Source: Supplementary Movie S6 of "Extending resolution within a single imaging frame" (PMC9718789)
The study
The authors present Mean-Shift Super Resolution (MSSR), an image-processing method that sharpens fluorescence images, used on single frames (sf-MSSR) or on short stacks of frames (t-MSSR), and try it on many kinds of sample.

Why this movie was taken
It is one of the live-cell examples. It shows the head of a living sperm from a CD1 mouse, incubated in capacitating medium, stuck to a concanavalin A-coated coverslip and filmed to follow acrosomal exocytosis, the fusion of the acrosome (a vesicle in the sperm head) with the plasma membrane. The text provided does not say what triggers it. Magenta is FM4-64, a dye that fluoresces when bound to membranes; green is SiR-actin, which labels F-actin. Single panel. 100 images were taken every 30 s with a 100x objective; each movie frame is a t-MSSR reconstruction (temporal mean) of 100 images of the same scene. The printed clock runs from 00:30 to 19:00 min. Scale bar 1 µm.

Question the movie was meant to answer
How do the membrane dye signal and F-actin in the sperm head behave over time, in level and in location?

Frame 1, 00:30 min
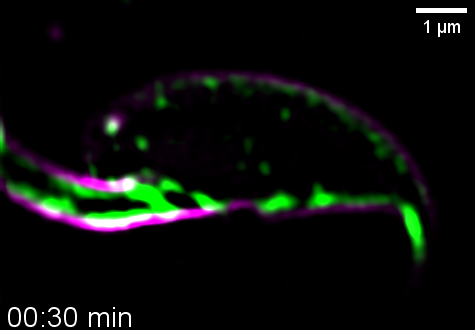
A mouse sperm head is a hooked, flattened case around a condensed nucleus, with the acrosome capping its convex edge and front and the flagellum joining at the back. The acrosome is a single large secretory vesicle lying just under the plasma membrane. In other studies, F-actin builds up during capacitation and is thought to hold these membranes apart until it is remodelled, when calcium-driven SNARE machinery fuses them at many points. Fusion would expose acrosomal membrane to FM4-64, so a rise in dye over the acrosome would report exocytosis, while SiR-actin shows whether the scaffold changes with it.

The acrosome is probably still intact now: FM4-64 follows the convex edge as one thin, faint line, consistent with dye reaching only the plasma membrane. It is much stronger along both sides of the neck and adjoining flagellum, so weak head signal is not simply a lack of dye. Just inside the convex membrane, F-actin forms a discontinuous layer of patches, where a cortical barrier would sit. Denser F-actin fills the neck, lines the ventral edge in clumps and occupies the hook tip. The interior, largely nucleus, is nearly empty apart from a few actin puncta.

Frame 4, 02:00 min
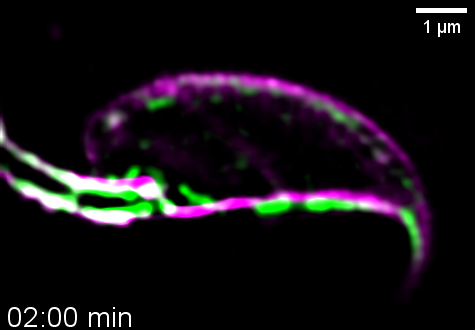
The sperm has begun a cell-wide membrane change that may be the onset of acrosomal exocytosis, and its midpiece contracts in the same step. Little happens until 01:00; by 01:30 FM4-64 climbs along the whole head outline, and by 02:00 it is several times its starting level. A thickened dye patch on the posterior shoulder of the convex edge could mark an early fusion site. Near the hook a second, fainter dye layer appears about 0.3 µm inside the plasma membrane, and along the ventral edge the main dye line now lies on the inner side of the F-actin clumps. Deeper membrane may be becoming accessible, though the flagellum swings and the head shifts slightly, so a tilt or focus change could do this too.

In the midpiece beside the neck, the dye-marked membranes close from about 1.0 to 0.8 µm across by 01:30 and turn wavy, while the F-actin sheath inside keeps its width of about 0.75 µm, which a simple focus change would not explain well. In other mouse sperm, midpiece membrane approaches its actin in this way around exocytosis, after a calcium rise [PMC11560130]; calcium is not imaged here. The dense actin block bridging the neck breaks into thin strands in the same step, but patches under the convex membrane persist and strengthen, so the cortical barrier is not being dismantled.

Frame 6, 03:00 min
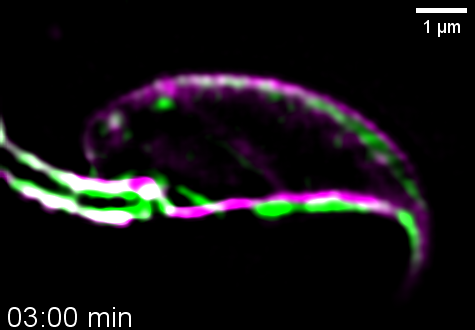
The membrane change has slowed: FM4-64 along the head outline holds near its 02:00 level instead of climbing, so this minute gives no sign of a spreading wave of fusion. The dye patch on the posterior shoulder also stays put without spreading, which weakens my earlier reading of it as a fusion site.

A faint dye streak now runs obliquely across the head, from the ventral edge up toward that shoulder, with a thin F-actin thread alongside it by 03:00. This could be the rear margin of the acrosome or the equatorial segment, and the shoulder patch may simply be where that margin meets the edge.

F-actin is the more active component. Beneath the anterior convex membrane, separate patches progressively join into a nearly continuous band, while the actin bar under the shoulder shortens into a compact spot. The cortex there is probably polymerising or redistributing filaments rather than dismantling its barrier, although a slight tilt could also align the patches. The ventral clumps and neck strands largely persist.

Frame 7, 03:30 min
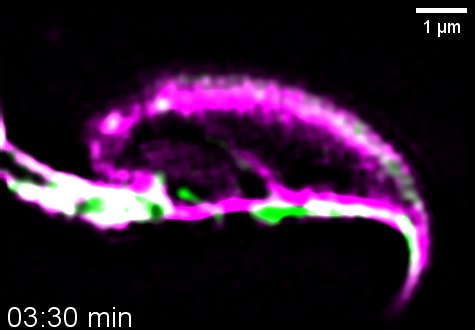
The acrosome has very probably begun exocytosis: within 30 s, FM4-64 jumps from a thin convex line to a bright band about 0.7 µm deep. Fusion pores opening at many points would let dye into the vesicle to stain its outer and inner membranes. The band fills from the posterior shoulder to the hook within one interval, too fast to show where it began.

The band's strongest part stops at the shoulder, and the oblique streak brightens where it joins the ventral edge, supporting my reading of them as the acrosome's rear margin. The 02:00 rise now looks like a prelude.

F-actin lies along the outer side of the dye band, so the dye has reached membrane deeper than the cortex. Near the shoulder its sharp patches blur into a diffuse layer with little change in total, while toward the hook the layer brightens by roughly three quarters. The cortex is therefore probably loosening in one place and building in another, not disassembling wholesale.

Dye also nearly doubles along the flagellum, surges at the neck and appears inside the posterior head, so a cell-wide change accompanies fusion. In other studies FM4-64 also rises in the midpiece with contraction after exocytosis, but dead sperm can take it up strongly too [PMC11560130]; no viability dye separates these here. Slight motion or defocus may widen the band.

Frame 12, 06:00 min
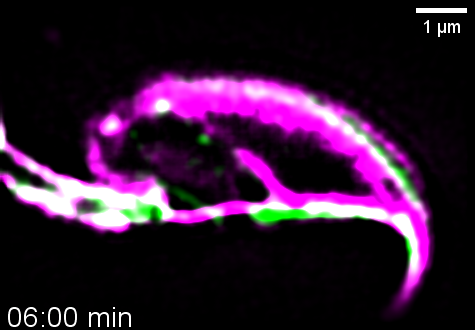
The acrosome appears to undergo a second step of membrane exposure after a pause. From 03:30 to 05:00 FM4-64 changes little over the convex side; at 05:30 it strengthens on the inner side of the band near the hook, and by 06:00 the whole band is brighter and about 0.85 µm deep. The oblique streak and hook brighten too, but the neck and flagellum stay level, so this step belongs to the acrosomal region and a uniform cell-wide dye rise fits less well than before. Exocytosis is probably staged, with more pores or wider ones letting dye reach inner acrosomal membrane. In other mouse sperm, small fusion pores are proposed to precede full fusion [PMC9046242].

F-actin over the acrosome keeps rising through the pause, by about 40% toward the hook since 03:30, and consolidates there into a continuous strand between a thin, beaded outer dye line and the broad inner band, which lie about 0.4 µm apart. These are probably the plasma and acrosomal membranes, with the cortex still between them; posteriorly, actin follows the outer face of the band. The beads are evenly spaced and sit near places already visible at 03:00. They could be gaps opening in the plasma membrane, as the study proposes, but sharpening can also fragment a line. The ventral clump persists.

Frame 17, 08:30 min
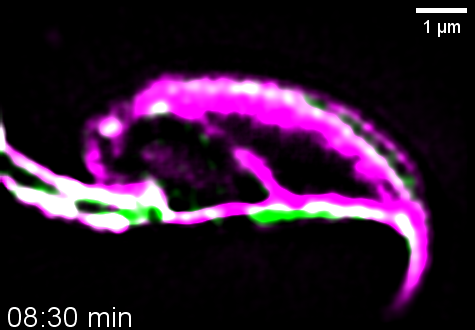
The acrosome has settled into a plateau after its second step: FM4-64 keeps nearly the same depth and strength over the convex side, so most of the membrane accessible at this stage is probably already stained. The oblique streak also holds, as expected if it is a stable rear margin.

The remaining change is near the hook. The main F-actin strand stays continuous but dims by about a quarter and comes to lie slightly closer to the inner dye band, by 0.05 to 0.1 µm, leaving only weak patches in the space under the beaded outer line. The two dye layers themselves stay about 0.4 µm apart, so the plasma membrane is not visibly lifting away; the cortex is probably drawing onto, or staying with, the acrosomal membrane as its outermost filaments are lost. Over the middle and rear of the acrosome, F-actin holds or rises slightly.

At the neck, the dye that filled the space between the flagellar walls begins to clear, and the walls become distinct again. An actin spike at the dye-rich neck projection persists. Interior puncta come and go without a clear trend.

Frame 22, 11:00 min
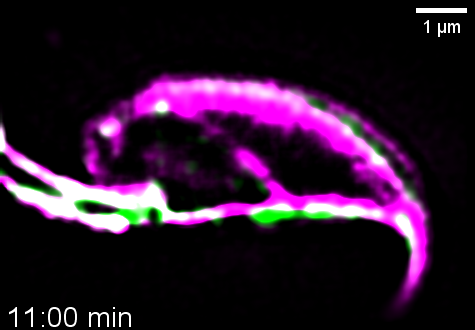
The acrosome stays on its plateau, now with a slight loss: the main FM4-64 band keeps most of its depth, so no further round of membrane exposure is visible. Dye thins progressively on the band's inner side near the hook. By 11:00 the outer plasma-membrane line and the oblique streak are also weaker, by roughly 15%, with the streak pinched partway along. Some exposed membrane may be shedding as vesicles, but none is seen leaving, and bleaching or a small focus change could dim these thin structures together.

F-actin persists as a continuous layer on the outer face of the band, but it declines by about a sixth along the whole convex side. Near the hook, weak segments remain between the two dye layers, whose separation does not change. F-actin also flanks the oblique streak from 09:00 to 10:30, so a small filament pool probably borders the acrosome's rear margin. The ventral actin layer narrows into two clumps by 10:30, and actin in the hook tip weakens as well. Neck actin remains dense but is saturated, so slow filament loss and bleaching cannot be told apart. Dye continues to clear from between the flagellar walls at the neck.

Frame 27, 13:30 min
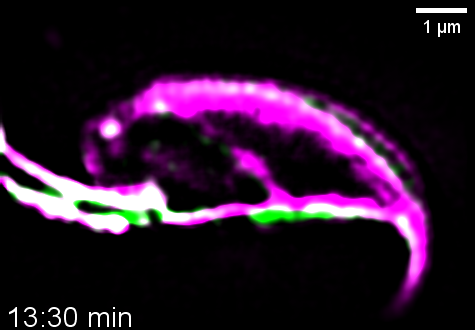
The acrosome remains on its plateau, with no further round of exocytosis visible: the FM4-64 band keeps its depth and strength from shoulder to hook. Exposed acrosomal membrane is therefore staying on the head rather than leaving in bulk. The beaded outer line stays separate from it at the same distance and varies a little from frame to frame, but ends no brighter than at 11:00. Slow dye loss or bleaching in that line remains possible. The oblique streak declines slightly, mostly where it joins the ventral edge; dye loss, membrane rearrangement or a slight focus change could explain that.

F-actin continues to fall slowly along the acrosome, by a further tenth or so, while its layer still follows the outer face of the dye band. A dip at 12:00 affects actin over the whole cell and recovers by 12:30, so it is probably an imaging fluctuation. Weak segments persist between the two dye layers near the hook, so a remnant of the cortex probably still spans the gap. The actin-rich spot at the shoulder is smaller than at 08:30 but persists. The spot behind it, on the posterior outline, contains both dye and F-actin; its dye area shrinks slightly while its actin remains. Ventral and neck actin largely persist, although saturation there could hide bleaching.

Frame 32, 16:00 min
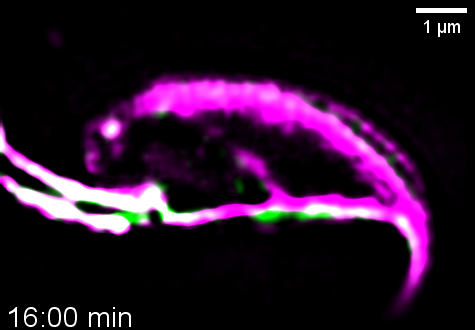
The acrosome stays on its plateau, but the actin against its membrane is thinning faster. FM4-64 keeps nearly the same depth and strength from shoulder to hook, and the beaded outer line persists, so neither new fusion nor bulk membrane loss is visible. F-actin along the outer face of the band falls by about a third between 13:30 and 16:00, from shoulder to hook, though a faint continuous layer remains. The actin spot at the shoulder is still strong at 14:30, weakens from 15:00 and is nearly gone by 16:00. Near the hook, only faint actin segments remain in the gap.

Remnants of the cortex are probably depolymerising slowly, long after the main dye rise, so this loss cannot have triggered it. Ventral actin also shrinks, by roughly a fifth in area, and actin in the hook tip weakens, so the loss is not confined to the acrosome. Neck actin stays dense but saturated, and part of the drop at 16:00 appears in several regions at once, so bleaching or a small focus change could contribute.

The oblique streak fades by about a quarter, most clearly at its inner end. Actin beside it flickers, suggesting turnover rather than a stable scaffold.

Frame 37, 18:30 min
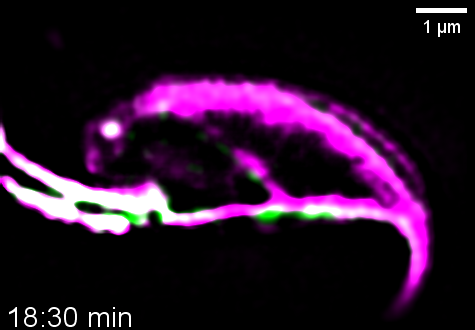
The acrosome is in a steady state, with no sign of further fusion or bulk membrane loss: the FM4-64 band keeps its depth and strength, and the beaded plasma-membrane line near the hook stays separate from it. More than twelve minutes after the second step, exposed membrane is still held on the head, probably because much of it is inner acrosomal membrane, which in other studies remains over the nucleus after exocytosis.

The oblique streak no longer fades; it recovers slightly from its low point at 16:30 and its inner end is compact, but it remains clearly weaker than at 08:30. Part of its decline was therefore lasting, whether by membrane rearrangement, dye loss or bleaching, and part was fluctuation.

F-actin thinning also slows almost to a stop. A dim layer remains along the outer face of the dye band, at about two fifths of its peak level, with weak segments in the gap near the hook and a faint shoulder signal. The slow depolymerisation I suggested at 16:00 has therefore nearly run its course, or reached a stable remnant. Actin puncta beside the streak keep changing position, consistent with local turnover, though such weak signals could be noise. Neck actin stays dense, while the ventral clump becomes slightly more compact.

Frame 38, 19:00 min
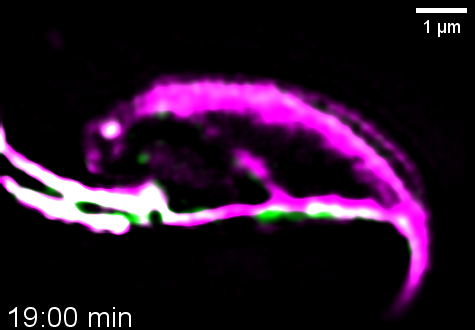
The acrosome ends the movie in the same steady state: the FM4-64 band keeps its depth and strength from shoulder to hook, and the beaded plasma-membrane line stays separate from it. The exposed membrane is still on the head, with no new fusion or bulk shedding visible. No acrosomal-content marker is present, so exocytosis remains an inference from the stepwise dye rises at 03:30 and 05:30 to 06:00.

F-actin shows only small fluctuations. The punctum beside the oblique streak weakens while another appears in the posterior head; local turnover or noise could explain these changes. Actin in the gap near the hook is barely detectable, but a dim layer still follows the outer face of the dye band, and ventral and neck actin persist. Across the movie, membrane dye rose in steps and then largely held, while F-actin over the acrosome built up to a peak between about 05:00 and 08:00 and then fell by more than half, so its loss came after the main dye rise.

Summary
A capacitated sperm carries one large vesicle, the acrosome, under the plasma membrane of its head. In other studies, cortical F-actin holds the two membranes apart until calcium-driven fusion. At 00:30 the acrosome was probably intact: FM4-64 marked a thin convex line, with F-actin patches just inside it. Between 01:00 and 01:30 dye began to rise around the head, the neck actin bridge broke up, and the midpiece membrane closed from about 1.0 to 0.8 µm onto an unchanged actin sheath. Dye then paused while convex actin joined into a band. By 03:30 a dye band about 0.7 µm deep appeared from shoulder to hook, very probably acrosomal membrane exposed by fusion. A second step at 05:30 to 06:00 deepened it. The band then largely held to 19:00, thinning slowly, so much of the exposed membrane stayed on the head. Near the hook, a beaded outer dye line, probably plasma membrane, stayed about 0.4 µm outside the band. F-actin between them peaked around the second step, settled against the band and slowly faded.

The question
The movie answers partly. FM4-64 rises in steps (01:30 to 02:00, 03:30, 05:30 to 06:00), then plateaus; it shifts from a thin outline to a deep band over the acrosome, plus an oblique streak, and also rises at the ventral edge, hook, neck and flagellum (compare 00:30, 03:30 and 08:30). F-actin over the acrosome rises too, roughly fivefold to a peak between about 05:00 and 08:00, going from patches to a layer on the outer face of the dye band; it then falls by more than half by 16:00 and levels off. Ventral and hook actin also decline; neck actin persists. Dye bleeding into the actin channel is a poor explanation, because the dye-saturated inner band shows almost no actin signal. Bright, saturated regions and nonlinear sharpening make levels qualitative, and bleaching may add to the late actin fall. One cell, without a content marker, viability dye or unreacted control, cannot prove exocytosis or causation.

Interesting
First, dye enters the acrosome in two main steps separated by about two minutes, and only the first also raises the neck and flagellum. Fusion may be staged, with early pores admitting dye before more open or widen, as proposed for mouse sperm [PMC9046242]; moderately sure of the steps, less of the cause. Test with an acrosomal-content reporter, calcium imaging and faster sampling.

Second, F-actin builds up over the acrosome during the dye rise and falls only afterwards, whereas barrier models predict rapid depolymerisation before fusion [PMC6747110]. Actin here may assist or follow membrane exposure, or bulk signal may hide small clearings at pores. The order is clear, its meaning uncertain. Test with actin stabilisers or depolymerisers and a second actin probe.

Third, the midpiece contracts at 01:30, two minutes before the acrosomal jump. In other mouse sperm this contraction accompanies exocytosis, follows a calcium rise and brings membrane onto the actin sheath [PMC11560130]. A shared calcium signal might drive head and midpiece; the narrowing is clear, but it is seen once, as the flagellum moves. Test by imaging calcium and midpiece width in many sperm, including ones that do not react.

